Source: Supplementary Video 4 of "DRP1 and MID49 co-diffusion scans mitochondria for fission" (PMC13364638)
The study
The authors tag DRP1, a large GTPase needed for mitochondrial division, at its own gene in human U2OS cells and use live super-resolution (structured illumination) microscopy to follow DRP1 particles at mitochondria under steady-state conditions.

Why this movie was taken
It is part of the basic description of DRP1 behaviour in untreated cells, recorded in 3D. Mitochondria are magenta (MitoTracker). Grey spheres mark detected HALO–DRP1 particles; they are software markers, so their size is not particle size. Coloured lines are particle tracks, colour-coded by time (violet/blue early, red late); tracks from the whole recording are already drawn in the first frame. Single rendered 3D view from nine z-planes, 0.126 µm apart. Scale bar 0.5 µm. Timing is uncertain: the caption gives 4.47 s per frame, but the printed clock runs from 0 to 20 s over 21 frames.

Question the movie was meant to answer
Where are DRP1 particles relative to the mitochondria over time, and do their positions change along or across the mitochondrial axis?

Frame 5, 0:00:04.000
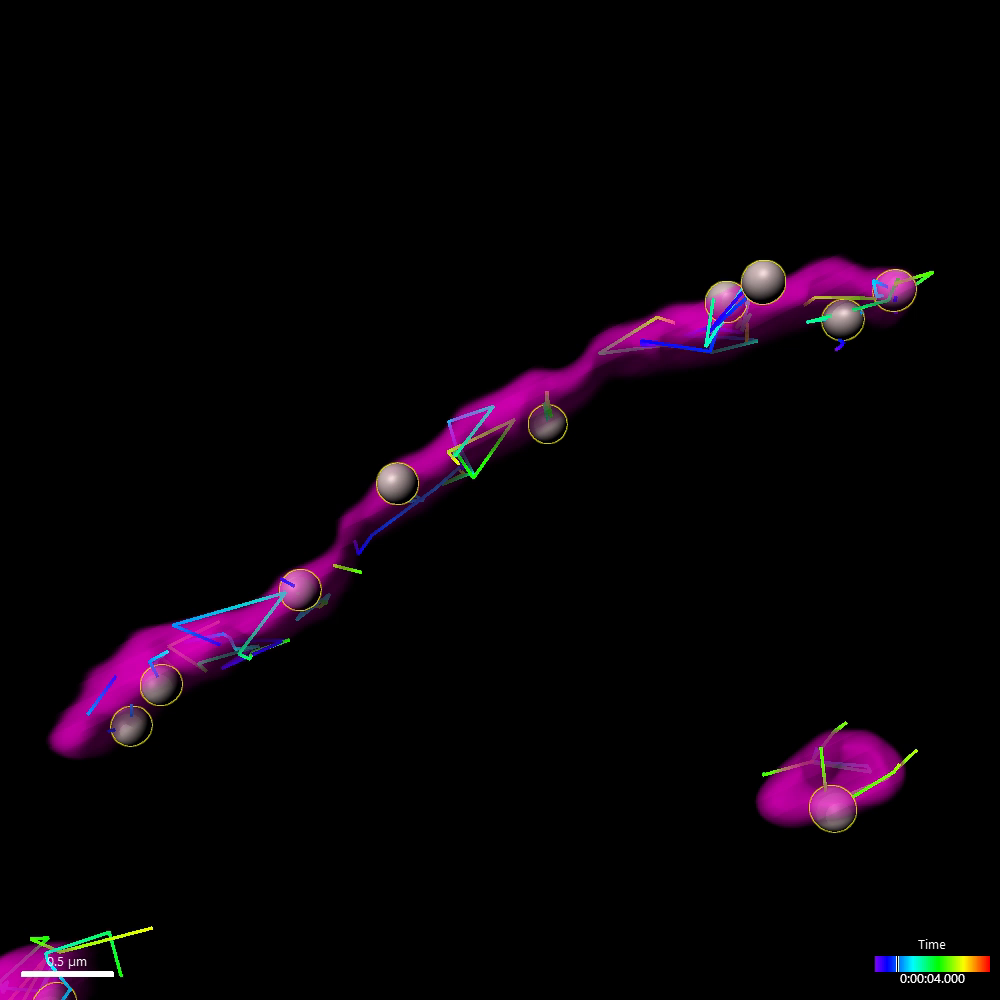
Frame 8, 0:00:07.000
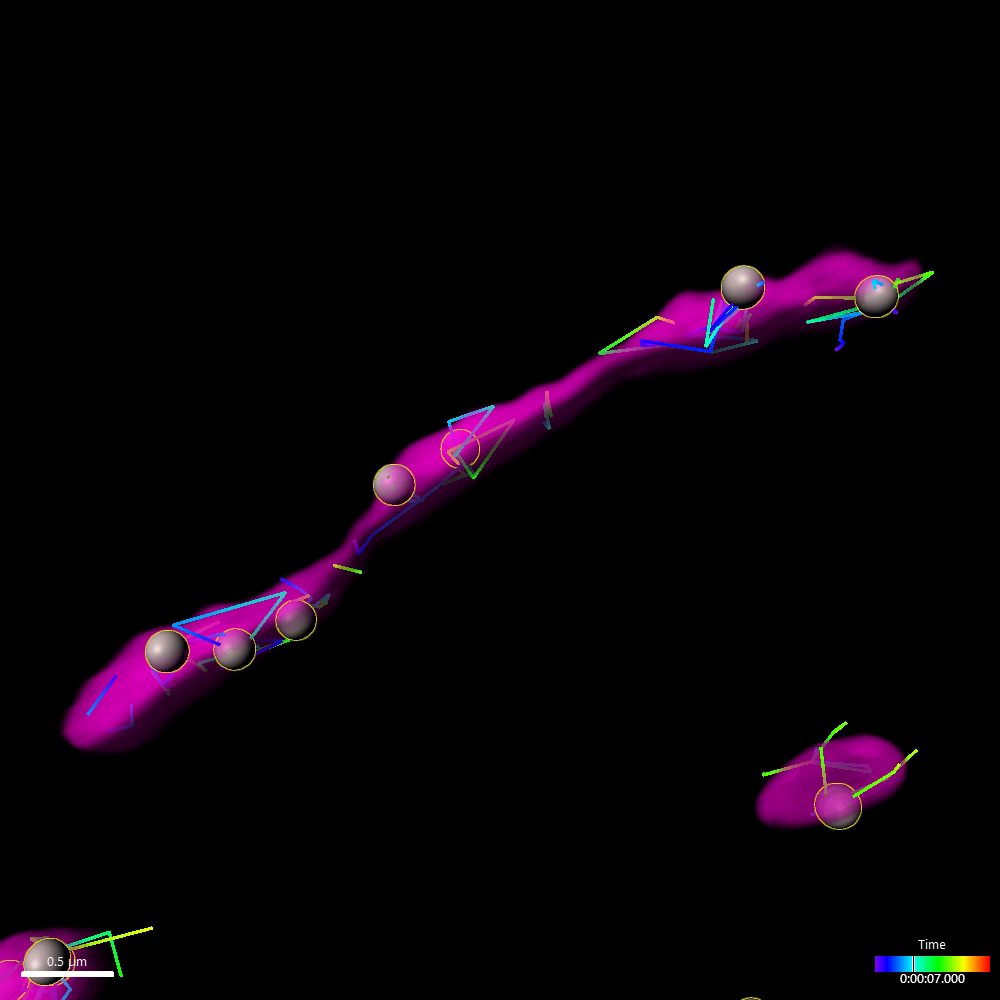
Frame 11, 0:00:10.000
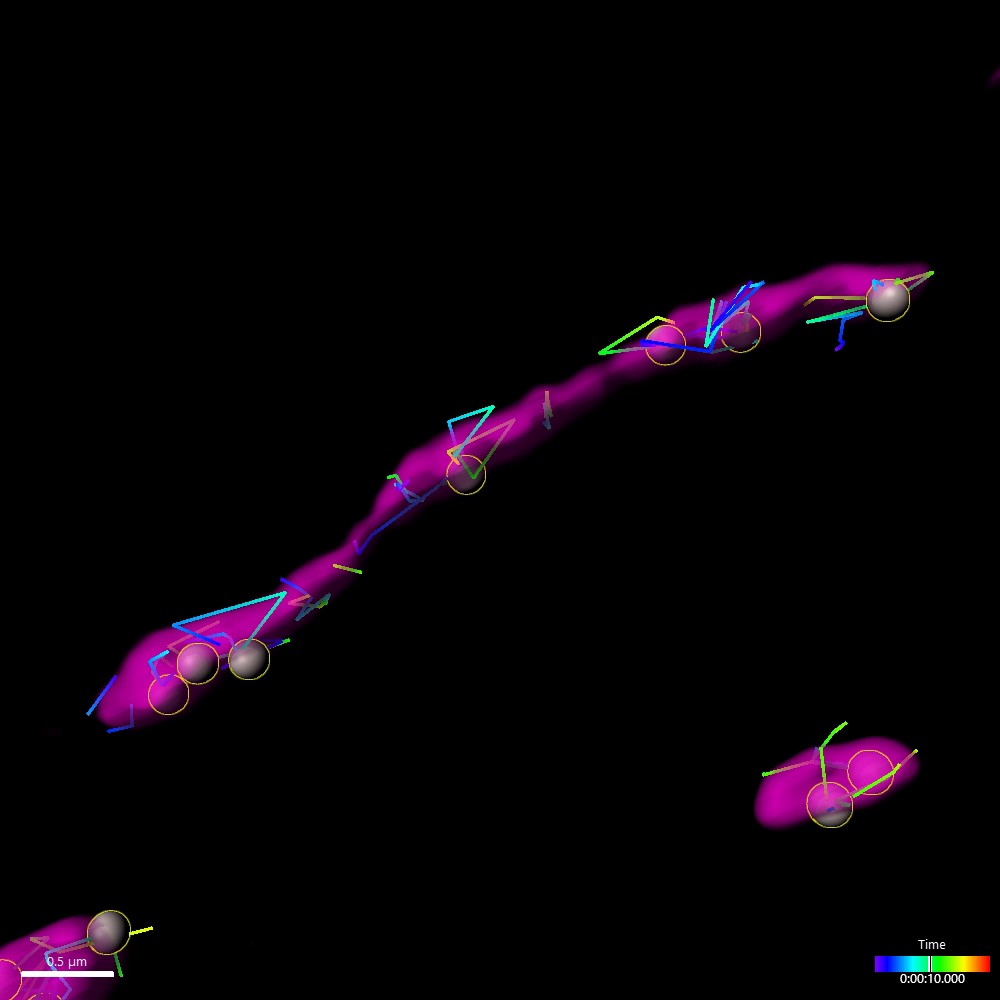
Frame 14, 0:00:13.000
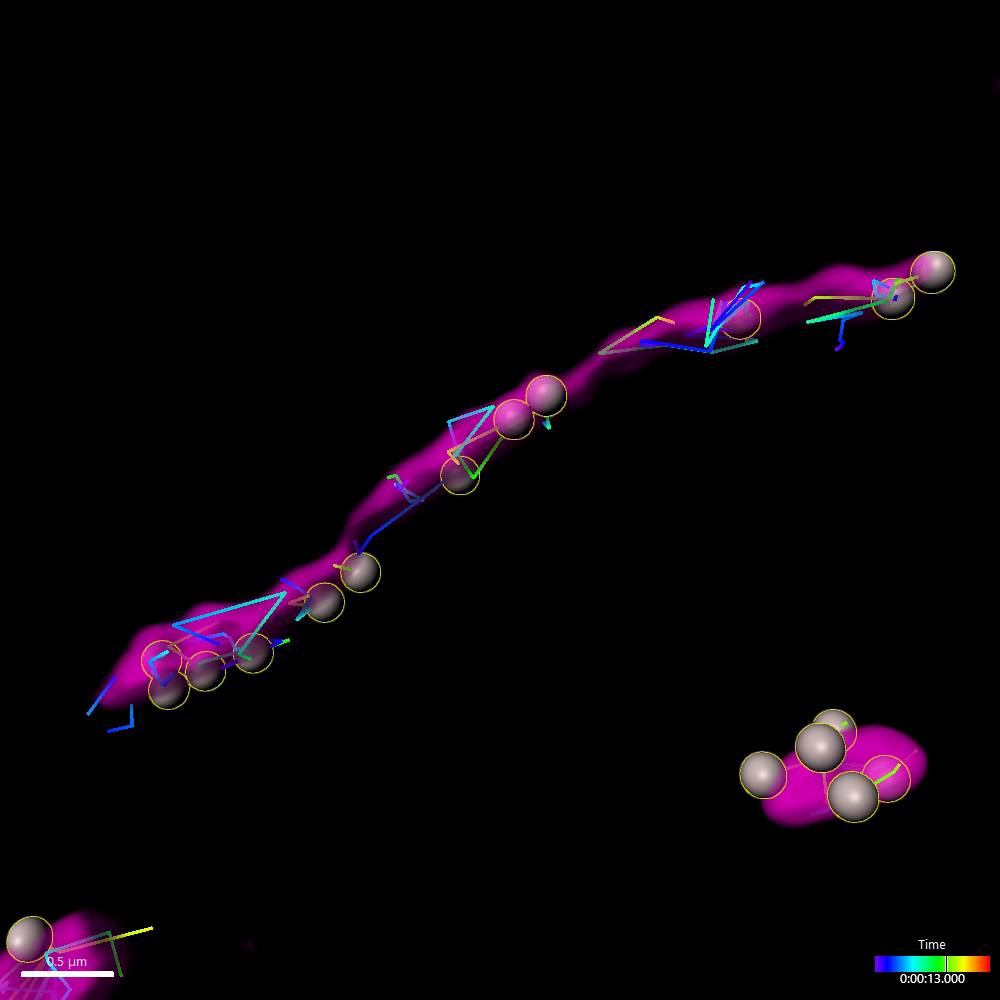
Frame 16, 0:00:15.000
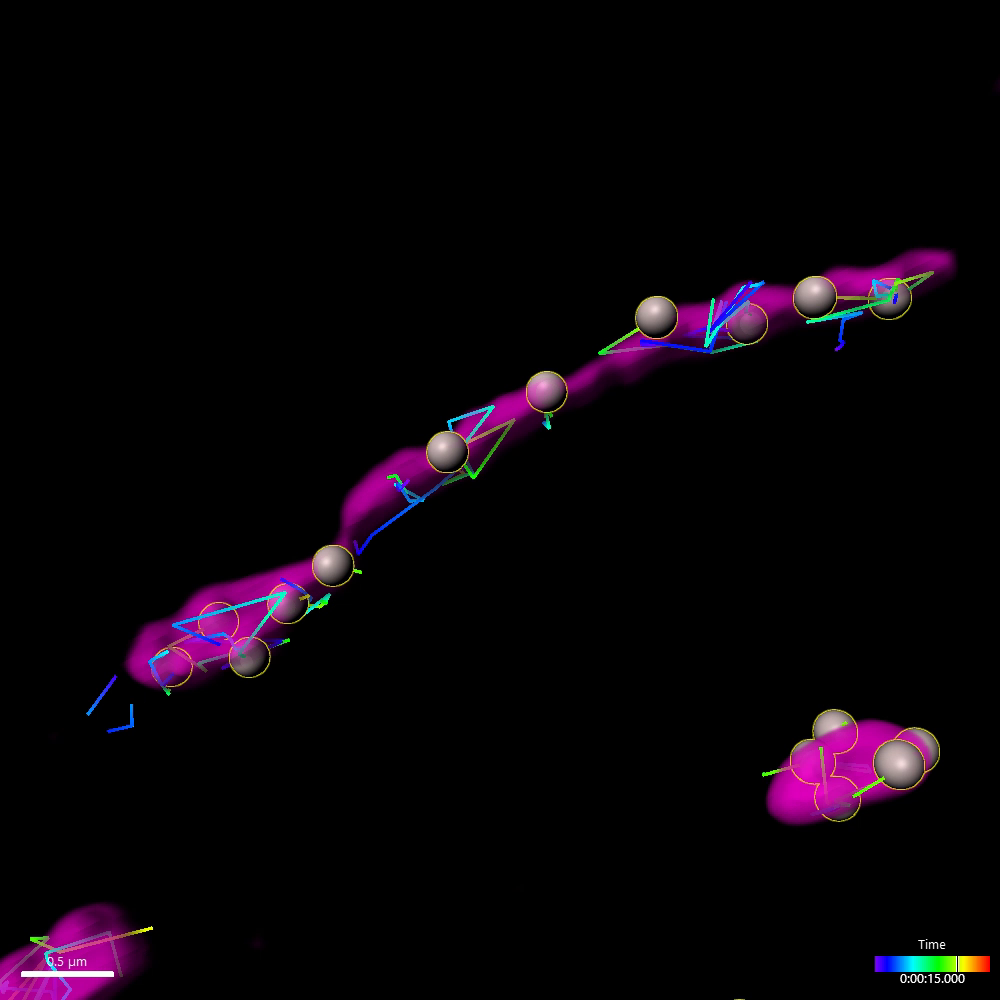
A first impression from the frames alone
A recurrent DRP1 site lies where the bulge-to-neck boundary later forms. Seen: markers return to one axial position at frames 5, 6, 9 and 12-17, with almost no spread sideways and about 0.2 µm of spread across the tubule. At frames 18-21 the mitochondrion makes a distinct knob at this position, and a thin segment starts immediately beyond it. The DRP1 site therefore precedes and predicts where the tubule changes calibre, rather than sitting on the thinnest point. Inference: DRP1, or the contact that recruits it, may act as a collar or anchor that limits how far the narrow region spreads. Alternatively, a fixed tether defines both. DRP1 itself is undetected after frame 17, so its presence at the mature boundary is unknown.

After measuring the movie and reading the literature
Stalled fission protein beside an already-present narrowing
In one mitochondrion, markers of a fission protein keep returning to one spot beside a narrow stretch, but the shoulder and narrowing were already visible in all four frames before the first marker at that spot, so the recording does not show that the protein foretells them.

The test the claim most needs, many tubules with and without DRP1, cannot be run: there is one rendered mitochondrion, no raw volume, no depletion. Two tests that could be run came out against the claim.

The first reader proposed that a recurrent DRP1 site precedes and predicts a bulge-to-neck boundary. The site is real as drawn: markers return in 9 of 17 frames to within 2.8 px. Video 5 shows the same recording from another angle, where the site scatters about 0.02 µm along the tubule. Free diffusion at the paper's rate would give 0.27-0.57 µm, depending on the clock. DRP1 thus seems held, or repeatedly captured, although the site was picked afterwards. Three other sites recur more often, and nine frames is only the 99th percentile of random placement.

The first adverse test concerns order. The shoulder is at x = 528-533 in 4 of 4 frames before the first marker and 527-530 in the last 4, and the second view agrees. The neck is present in frame 1. In Video 4 the knob grows from 0.02-0.05 to 0.07-0.11 µm, but in Video 5 it averages 0.14 µm both early and late. The growth is therefore probably bending or turning; that is inference. An undetected DRP1 population in the first frames cannot be excluded.

The second asks whether persistent sites mark later calibre steps. Twelve sites here do not do so significantly (p = 0.13), nor do three in Video 2. Both tests are weak.

Some measurements cut against my own reading. The shoulder nearly disappears at frames 8-9 in both views and then returns while markers recur. Strict thresholds lose it in one or two of the four early frames. The late edge is steeper and its fitted position is about 0.08 µm nearer the site, though the drawn track overlies it. A local effect of DRP1 on the edge is thus not excluded. Whether the spread across the tubule is rotation or depth error is undecided.

Ji and colleagues already measured lasting narrowing at stable Drp1 puncta that did not divide, and the source paper reports stalling at preconstricted sites and simulates trapping at shallow necks. What remains new is only that, in one tubule, the site lies on the shoulder instead of the thinnest part. Why it lies there is untested.

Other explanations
1. DRP1 collar that sets or limits the neck (about 8%). For: the shoulder returns after frame 9 while markers recur; the late edge is steeper. Against: shoulder in 4 of 4 pre-marker frames; no late growth in Video 5; 12 recurrent sites are not significantly nearer late calibre steps than random ones (mean 9.8 against 14.5 px, p = 0.13); 3 Video 2 sites show no link to late steps.
2. Outside tether (ER, actin) fixing both (about 12%). For: the spot stays at one image position while the left end retracts. Against: nothing in this recording shows a tether; several such spots exist.
3. Chance or selection makes the fixed spot look special (about 10%). For: 9 frames is only the null's 99th percentile and three other spots recur more often. Against: axial scatter is far below free diffusion.
4. Separate question, compatible with any of these: the across-tubule spread is depth error, not motion round the tube (about 50%). For: 98% of variance along one direction, similar at sites 36, 882 and roughly 191; site 191 moves with this one (r = 0.88, n = 7). Against: sites 510, 590 and 700 differ; other markers do not follow (r = -0.24); MitoTracker centroid does not follow.

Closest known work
NEAREST: PMC4755738 (Ji 2015, opened in passages): stable, non-productive Drp1 puncta in U2OS cells sit where mitochondria are narrowed to 215 ± 50 nm against 322 ± 64 nm, maintained over time. Same: stationary Drp1, lasting narrowing, no division. Differs: diameter measured at the punctum, not at a shoulder.
PMC13364638 (source, opened): DRP1 stalls at preconstricted sites. Same: narrowing first, DRP1 held. Differs: DRP1 on the constriction, quantified events end in fission.
PMC12215465 (yeast Ringo, opened in passages): Dnm1-dependent stable constrictions without ER contact. Differs: yeast, dependence shown by deletion.
PMC12384166 (abstract only, not opened): oligomeric DRP1 away from fission, at SR contacts in heart.
LEFT AS NEW: only the position on the shoulder rather than the thinnest part, in 1 tubule.

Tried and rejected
Steepest intensity rise in Video 5 (always y 424-425): rejected, caused by the static track line; its neck/bulge ratio may be partly affected too, so the left-edge contour replaces it.
Single-frame width-step fits: unstable at frames 3, 7 and 8.
Whole-mitochondrion depth shift as cause of marker spread: not supported.
Persistent sites predicting late calibre steps in this tubule: not significant, p = 0.13; noisy rendered widths.
Video 2 lead test: 3 persistent sites in the first 60 frames; shifted-site null at least as large in 32% (early slope), 57% (late slope) and 78% (change in slope). Sites lay on wider rows early (3.9%) and late (5.8%), which does not fit DRP1 sitting at necks. Weak: 3 sites, registration returned zero shift although the tip visibly moves, and puncta may affect the green width.
Video 5 as a replicate: rejected, same recording.

